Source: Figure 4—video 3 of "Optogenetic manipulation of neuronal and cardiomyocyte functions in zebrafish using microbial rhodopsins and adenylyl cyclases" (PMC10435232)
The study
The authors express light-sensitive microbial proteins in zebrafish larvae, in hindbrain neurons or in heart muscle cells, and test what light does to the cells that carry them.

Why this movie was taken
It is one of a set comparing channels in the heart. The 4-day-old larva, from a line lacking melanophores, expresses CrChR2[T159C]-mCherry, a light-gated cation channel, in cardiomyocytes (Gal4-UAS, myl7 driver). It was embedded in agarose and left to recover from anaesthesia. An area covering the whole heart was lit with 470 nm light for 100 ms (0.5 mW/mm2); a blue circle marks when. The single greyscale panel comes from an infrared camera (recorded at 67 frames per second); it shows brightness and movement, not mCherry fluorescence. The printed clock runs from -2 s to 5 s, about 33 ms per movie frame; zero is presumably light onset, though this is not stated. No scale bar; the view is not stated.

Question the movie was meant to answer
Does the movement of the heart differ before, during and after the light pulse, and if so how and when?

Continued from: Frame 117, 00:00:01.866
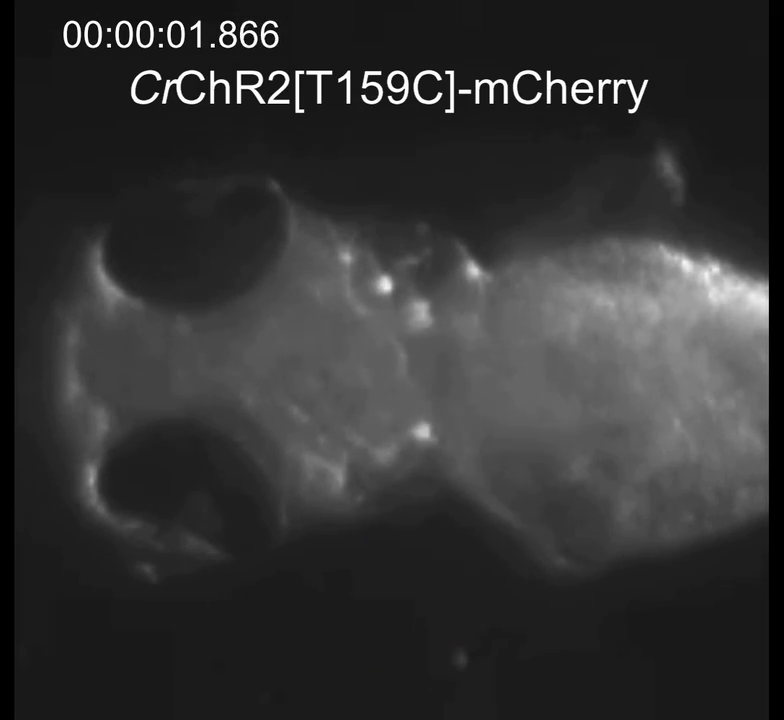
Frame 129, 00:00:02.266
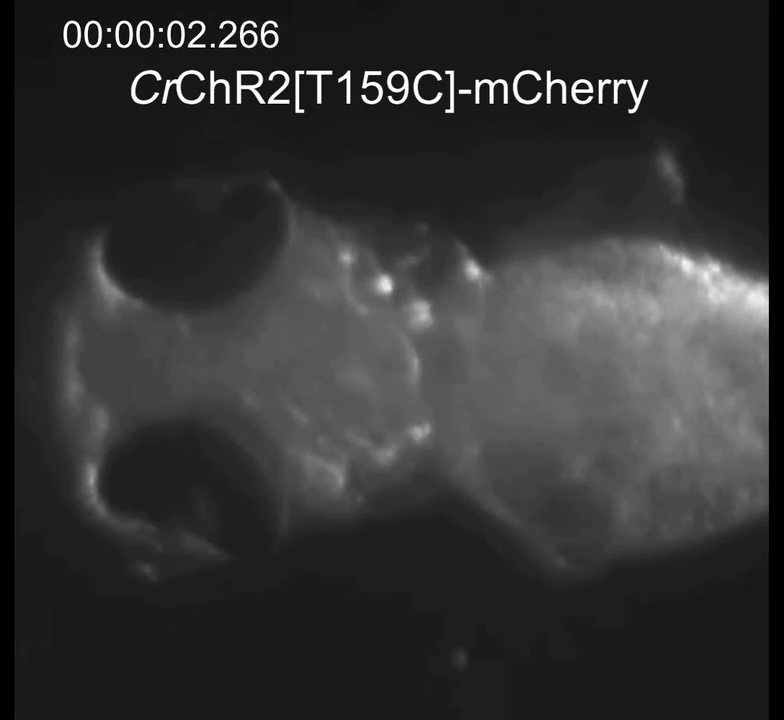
The heart completes another full beat and starts the next, so about two seconds after light onset it is still pumping at its baseline pace with no further missed stroke. The rear wall goes from withdrawn at 1.87 s to sharply bulged by 1.93 s, holds at 2.00 s, eases headward from 2.07 s, is withdrawn by 2.20 s and is out again at 2.27 s. That cycle of about 0.33 s lies within the baseline spread, and the side tissue is again brightest at withdrawal and fades as the wall bulges.

The outward stroke takes about 0.07 s and the return about 0.2 s. In zebrafish, blocking atrial contraction reduces flow through the ventricle (PMC5679653), so a fast outward stroke driven by the atrium, followed by slower emptying, would make this wall ventricular, though the chamber remains unidentified. The preserved stroke shape suggests that calcium release and relaxation in the cardiomyocytes have recovered, without evident slowing. From the light-pulse bulge to this one, the time is about 0.03 s short of seven baseline intervals, so the small phase advance remains.

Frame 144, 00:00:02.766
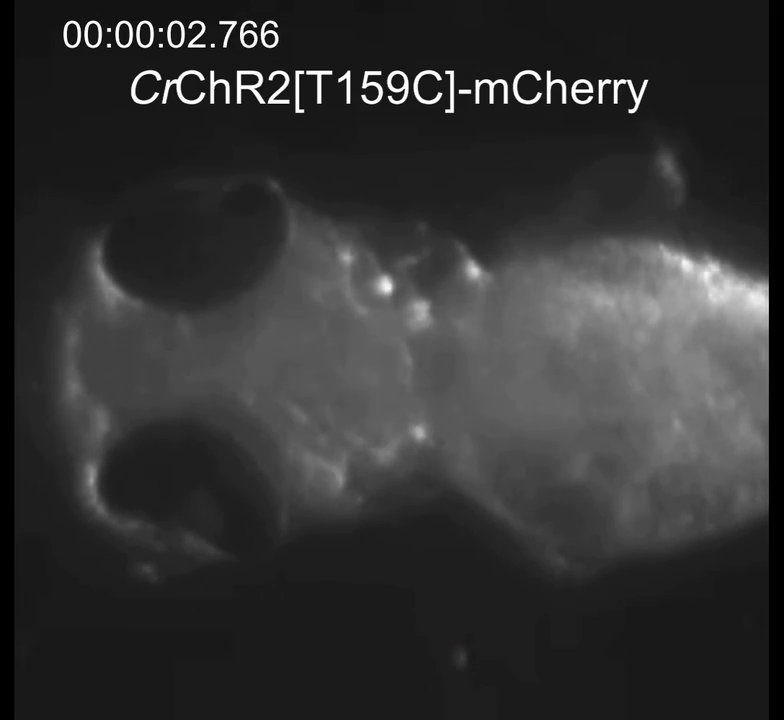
The heart completes another beat at its baseline pace and is well into the next return stroke, so no late effect of the pulse has emerged. The rear wall is bulged at 2.27 and 2.33 s, eases headward and fades by 2.43 s, is withdrawn at 2.53 s, is sharply out again at 2.60 s and has nearly withdrawn by 2.77 s. The outward strokes are about 0.33 s apart, with the same fast-out, slow-back shape, so the cardiomyocytes are probably being excited and relaxing normally on each impulse.

The side tissue is compact at 2.43 s but broader, brighter and shifted rearward at 2.53 s, before the wall moves out, and it fades as the wall bulges. It may therefore lead the wall, as an inflow chamber filling and then emptying would lead the one it fills. The same order preceded the delayed bulge after the pulse. By contrast, the side tissue's early cycle at 0.2–0.3 s was followed by no bulge, which fits an inflow beat that came too soon to fill the other chamber.

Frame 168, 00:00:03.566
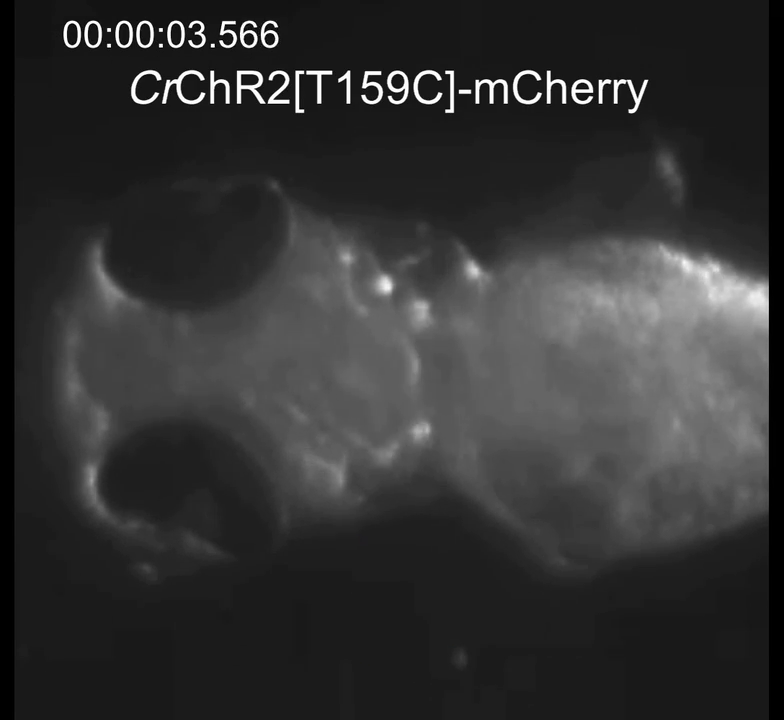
The heart continues at its baseline rate through 3.57 s, so no delayed slowing or further missed beat follows the pulse. The rear wall is nearly withdrawn at 2.77 s, partly out at 2.90 s and sharply bulged at 3.03 s. It then withdraws by 3.17 s, bulges again at 3.30 s, retreats at 3.43 s and is fully out at 3.57 s. Three outward strokes begin near 2.89, 3.21 and 3.53 s, a steady period of 0.32 s.

The wall reaches a similar rearward position in each full bulge, so stroke size shows no obvious decline. The side tissue is bright and rearward near withdrawal at 3.17 s and broader with the bulge at 3.57 s, so its coupling to the wall persists. The cardiomyocytes are probably cycling calcium and repolarizing normally on each pacemaker impulse. This continued regularity supports a transient, reversible disturbance.

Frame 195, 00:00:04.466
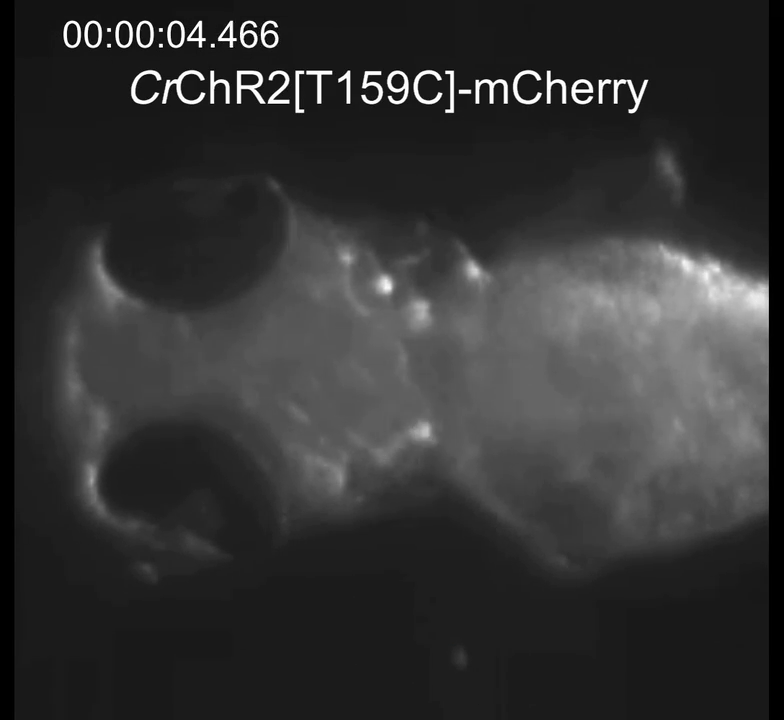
The heart keeps its steady rhythm to 4.47 s, about 4.4 s after the pulse ended, with no late slowing, acceleration or new pause. The rear wall is bulged at 3.57 s, has eased headward by 3.73 s and is only partly out at 3.87 s. It is fully bulged at 4.00 s, withdrawn at 4.17 s, out at 4.33 s and withdrawn again at 4.47 s. The outward strokes are 0.33 s apart, within a few hundredths of a second of the baseline period, and none is missing.

The wall's two end positions remain similar, so stroke size has not visibly fallen. The side tissue already looks broad and bright at 4.47 s while the wall is withdrawn, which supports its leading the wall, as an inflow chamber would.

The cardiomyocytes have probably kept normal excitability and calcium cycling since recovery, with no sign of lasting injury from CrChR2[T159C] activation. Wall motion alone cannot exclude subtler electrical changes.

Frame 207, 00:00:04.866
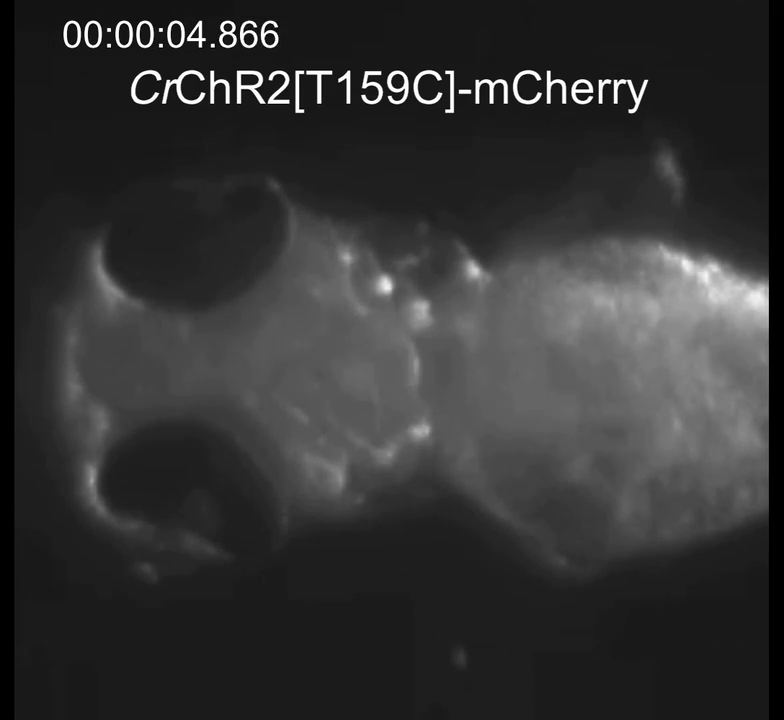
The heart completes one more full beat and begins another, so its baseline rhythm holds almost to the end of the recording. The rear wall moves from withdrawn at 4.47 s to bulged by 4.53 s, stays out at 4.60 s, eases headward from 4.67 s, is withdrawn at 4.80 s and is sharply out again at 4.87 s. That cycle of a little over 0.3 s keeps the fast-out, slow-back stroke seen before light. The side tissue spreads with each bulge and looks marginally broader at 4.80 s, before the wall moves, again weakly favouring a chamber that leads it.

Overall, the pulse was followed by one early contraction, a pause with one missing wall stroke, a slightly enlarged beat and then sustained recovery. The likely cause is that CrChR2[T159C] depolarized the cardiomyocytes directly, firing an out-of-turn beat that reset the pacemaker; some lingering inexcitability may have lengthened the pause. Movement alone cannot prove this electrical sequence, and one trial without a channel-free control cannot prove that the channel caused it.

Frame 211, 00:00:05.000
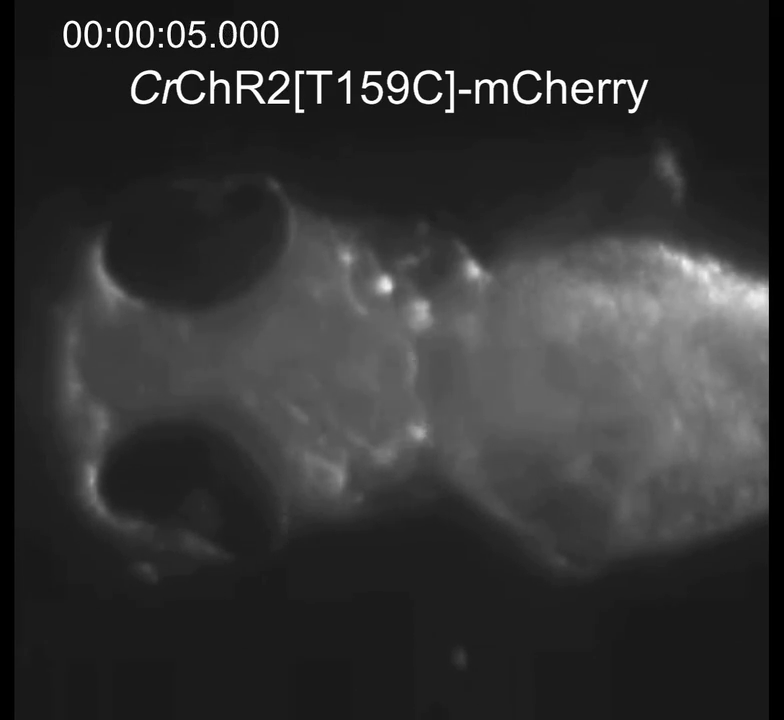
The heart is at the start of another ordinary return stroke as the recording ends, so its rhythm and stroke shape are still at baseline five seconds after light onset. The rear wall stays fully bulged toward the yolk through 4.97 s and at 5.00 s has begun to ease headward, fainter but far from withdrawn. The side tissue is broad early in the bulge and becomes compact before the wall's retreat, so the usual order of movement between the two is preserved.

This bulge is held for about 0.13 s before it yields, as in the beats before light, unlike the one cut short during the pulse. The cardiomyocytes are therefore probably again waiting for the natural impulse, then contracting and relaxing normally. The last beats add no new evidence on how the light produced the early contraction and the pause; voltage or calcium recordings from each chamber could follow that sequence directly.

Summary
The larval heart is driven by inflow pacemaker cells whose impulse normally crosses atrium and then ventricle, with calcium entry making each cardiomyocyte shorten. From -2 s to light onset the heart beat steadily, every 0.32 s: the wall in front of the yolk bulged rearward quickly, stayed out, then returned slowly, while neighbouring tissue moved in the opposite phase, as two alternating chambers would. Blue light at 0–0.1 s should have opened CrChR2[T159C] and depolarized the cardiomyocytes. The stroke already starting at light onset appeared on time, but the wall began to withdraw within 0.10 s, nearly 0.1 s too early, probably a light-triggered contraction. After full withdrawal at 0.23 s the wall missed its stroke due near 0.34 s and crept slowly outward, like a relaxed chamber filling passively. The next full stroke came at 0.6 s and was larger than usual. Regular beating then held to 5 s. The simplest account is an out-of-turn, light-evoked beat that reset the pacemaker, possibly with some lingering depolarization or refractoriness. Recovery within a second suggests a reversible electrical disturbance without lasting injury.

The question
Yes, heart movement differs during and after the pulse, but only briefly. Before light, wall strokes recur every 0.32 s and the wall stays more than half out for about 0.2 s of each. During light (0–0.10 s), the expected outward stroke occurs but is cut short: the wall is half withdrawn by about 0.13 s, and stays out for only 0.12 s. Afterwards one stroke is missing, the gap between outward strokes being 0.57 s; a larger stroke follows at 0.60–0.73 s, and regular beating is evident by 1.30 s and continues to 5.00 s. The movie answers clearly for timing of this wall's movement, but only partly for cause: chambers are unidentified, voltage is invisible, and this is one trial without a channel-free control. Blue light alone is an unlikely cause: in a companion study, 1 s of 470 nm light at the same intensity did not arrest the hearts of siblings without the light-sensitive protein (PMC10435233), although subtler effects of light were not excluded.

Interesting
1. The wall withdrew early during the pulse, after an outward stroke on time. Light may have fired the ventricle directly, bypassing the delay between the chambers. Confidence is moderate; pulses at other phases of the beat, with voltage or calcium imaged in each chamber, would test it.

2. The tissue beside the wall made an extra, early cycle at about 0.1–0.27 s with no bulge after it. The inflow chamber may also have beaten early, into a ventricle still contracted. Confidence is low to moderate, because this tissue is only a shadow of a chamber; chamber-resolved imaging could test it.

3. Later strokes came about 0.02–0.04 s ahead of the pre-light rhythm, roughly a tenth of a cycle, and the first returned 0.07 s ahead. This favours a reset pacemaker over one that kept time while a beat failed. Confidence is low to moderate, since a brief rate change could give the same shift. Lighting the inflow region or ventricle alone over many trials would separate these.

4. The wall crept outward during the pause and then overshot. That argues against sustained contraction and for a relaxed, overfilled chamber. Confidence is moderate; measuring chamber volume through the pause would confirm it.

